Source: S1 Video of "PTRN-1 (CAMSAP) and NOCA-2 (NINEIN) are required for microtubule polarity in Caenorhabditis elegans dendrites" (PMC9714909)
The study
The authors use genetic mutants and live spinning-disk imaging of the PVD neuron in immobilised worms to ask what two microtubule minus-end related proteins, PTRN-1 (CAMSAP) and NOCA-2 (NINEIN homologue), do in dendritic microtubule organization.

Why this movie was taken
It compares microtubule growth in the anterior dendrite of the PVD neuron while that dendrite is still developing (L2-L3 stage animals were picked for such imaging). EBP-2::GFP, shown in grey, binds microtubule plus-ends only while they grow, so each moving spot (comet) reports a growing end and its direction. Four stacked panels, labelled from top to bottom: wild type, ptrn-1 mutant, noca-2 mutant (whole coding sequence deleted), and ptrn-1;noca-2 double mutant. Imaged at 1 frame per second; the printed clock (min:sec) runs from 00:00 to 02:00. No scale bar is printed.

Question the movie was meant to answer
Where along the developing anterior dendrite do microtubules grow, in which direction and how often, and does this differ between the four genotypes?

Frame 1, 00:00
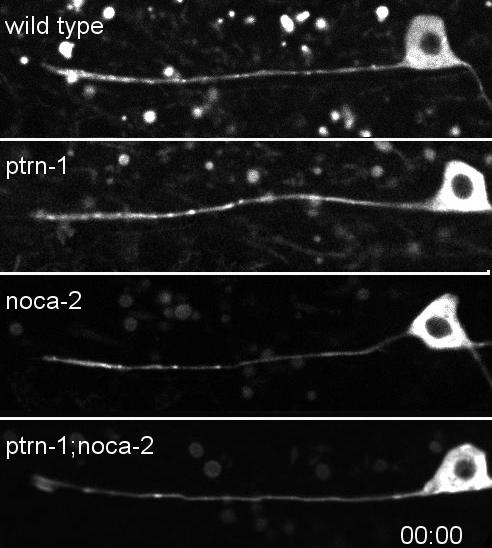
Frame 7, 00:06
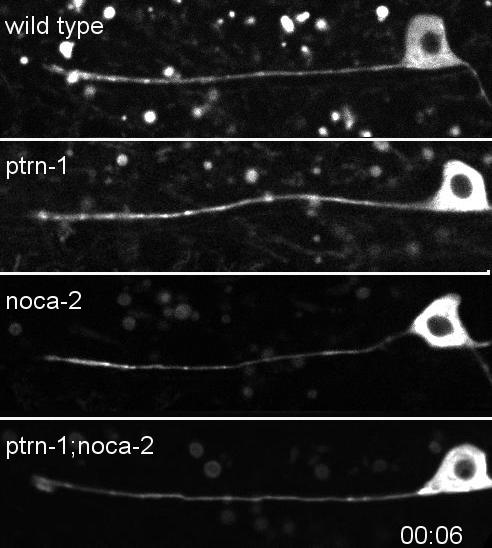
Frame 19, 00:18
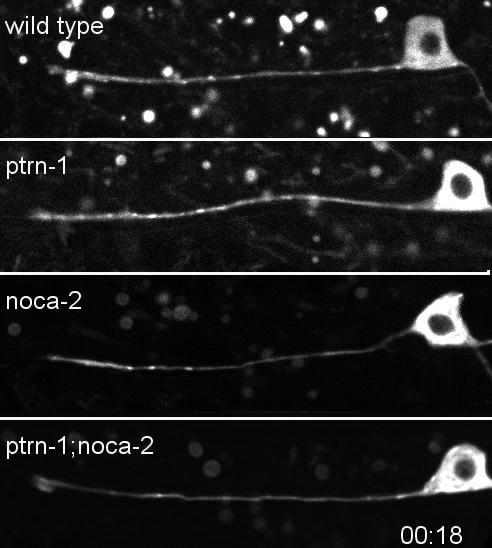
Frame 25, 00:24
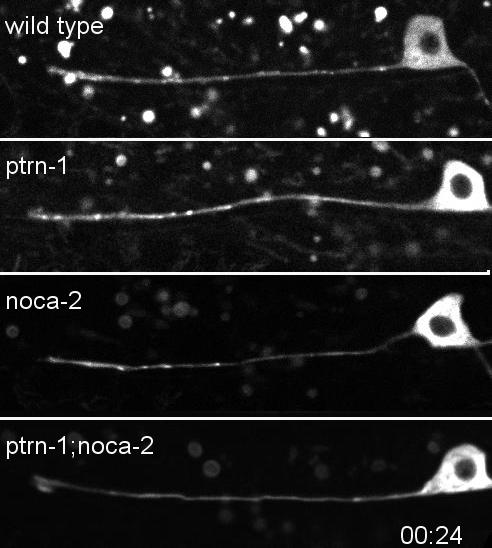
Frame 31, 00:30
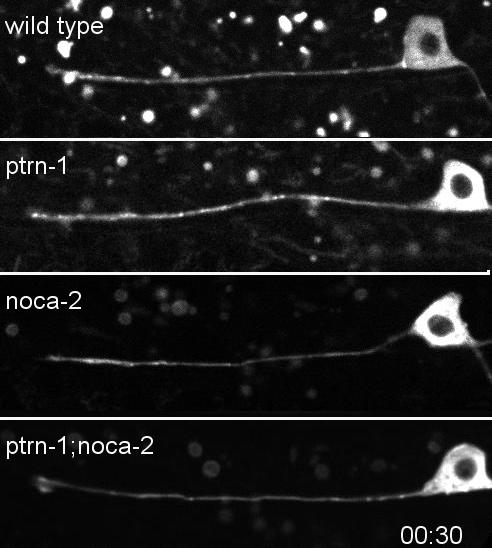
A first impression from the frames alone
Tipward comets at the distal hot spot restart at nearly regular intervals, about 17 s apart. The notes record clustered starts but not their timing. Starts at about 00:13, 00:31, 00:48, 01:05 and 01:22 are spaced roughly 17-18 s apart. A comet already out at 00:00 lies where the 00:13 comet lies at 00:17, which suggests an earlier start one interval before. The rhythm then breaks, with starts near 01:29, 01:35 and 01:52. Inference: a single microtubule may cycle, growing a limited length, shrinking to a stable segment and being rescued there, so its period would be growth time plus shrinkage time. Independent nucleation should give more irregular intervals. The sequence is short, and frame sampling or compression refresh could exaggerate the regularity.

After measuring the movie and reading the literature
Microtubule growth keeps restarting at one dendrite spot
In one double-mutant worm neuron, microtubule growth toward the dendrite tip started nine times in two minutes from one short stretch, the first five about 17 seconds apart, which is probably an ordinary short microtubule growing and shrinking back rather than a clock.

The first reader saw tipward comets restarting about every 17 s at one spot in the ptrn-1;noca-2 dendrite. The kymograph confirms it. In this single neuron nine comets, all tipward, start in one short stretch at 13, 30, 47, 64, 82, 89, 95, 103 and 112 s. Four of eight intervals are 17-18 s, each start good to about 1 s; the other four are 6-9 s. The comets stand well above noise, and background, soma and fixed blobs carry no 17 s signal.

Is it a rhythm? Not convincingly. Four such intervals are rare if starts are scattered at random (0.4-0.8%), but growth and gap times from this same neuron, shuffled and alternated, give them in 2-8% of simulations. The stretch was also picked by eye for its regularity.

The test that would settle the cause, labelled tubulin beside EBP-2 in this genotype, is not available. My inference is one, sometimes two, short microtubules that grow, shrink and regrow. For it: none of eight successive starts comes before the previous comet has gone, expected in 0.2% of random placements. Across nine gaps, longer waits go with longer distances back (rho 0.74). The paper's S1C Fig shows just such a sawtooth, with the polymer's faint triangle collapsing between runs, in mature dendrites, and tubulin kymographs show triangles too.

Several measurements go against it. Within the five gaps of the regular part, wait and distance are unrelated (rho -0.3). Implied shrinking speeds vary fourfold. At 116-119 s two tips run in parallel, and two more doubtful cases would weaken the no-overlap result to 8%. Repeated nucleation at a local site remains a serious rival.

The restart point also shifts somaward, 184 to 213 px in 100 s, while fixed landmarks stay still. With all nine starts the trend is modest (rho 0.67, P=0.047), because the 103 s start jumps back tipward. Its cause is untested.

The authors plotted evidently this neuron in Fig 2D, and repeated starts from one position were described in PVD before. In review they agreed that nucleation and regrowth cannot be told apart. I found no discussion of timing or of the shift. The observation is real, but largely an ordinary behaviour already visible in the paper's figures; only the shifting start in one double mutant is left as a lead.

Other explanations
(1) Repeated nucleation at a local site, e.g. stray gamma-tubulin or a RAB-11 vesicle (about 25%). For: shared origin, doubled tips, no gap-distance relation in the regular part, somaward shift. Against: 0 of 9 comets go somaward; successive starts do not overlap, although a dead time would also give that; distal RAB-11 is lost in most double mutants (9 of 11 by my reading of Fig 3F) and the S2 double-mutant cell shows no obvious slow mid-dendrite track, but that is another, younger-looking cell. With a 5 s dead time, 7% of runs give 4 intervals within 2 s, so timing does not exclude it. Needed and not available: gamma-tubulin with EBP-2 in double mutants. 
(2) Microtubules arriving from the soma: no comets between x 220 and 290 feed the spot. 
(3) A true 17 s timer (about 5%): rhythm ends after five starts; 2-8% of alternating simulations match it. 
(4) Codec, focus or drift artefact (<3%): checks. 
(5) Doubled tip as one split comet rather than two microtubules: not resolvable.

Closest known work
Nearest: the source paper itself, PMC9714909 (opened), S1C: repeated EBP-2 runs from one place with visible collapse, in mature dendrite, no timing given. PMC3932522 (opened by search terms): in PVD tertiary dendrites 'multiple EBP-2::GFP movements emanated from the same position', read as a local factor; PTRN-1::tdTomato animals, no timing. PMC7375809 (opened by search terms): tubulin triangles and plus-end-out pauses of about 10 s in developing PVD; wild-type tip region. PMC5399302 (opened by search terms): growth coupled to shrinkage; repeated loop formation and collapse in dhc-1. PMC3260198 (not opened, abstract): GTP-like islands promote rescue in vitro. Left as new: only that this happens in one ptrn-1;noca-2 neuron, deep in the developing dendrite, with four near-equal intervals and a mostly somaward-shifting start.

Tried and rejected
Arrival regularity at fixed positions: no 4-interval run in any of 4 panels, and it misses this spot because starts shift. Periodicity in background, blob, soma: none. Lattice brightness as a sign of shrinkage: no clean signal. Run length against next gap: P=0.20. Gap against distance in the first five gaps: rho -0.3. RAB-11 track in S2 double mutant: bright granules and body movement, no obvious slow punctum. Searches for periodic comet starts: no match.

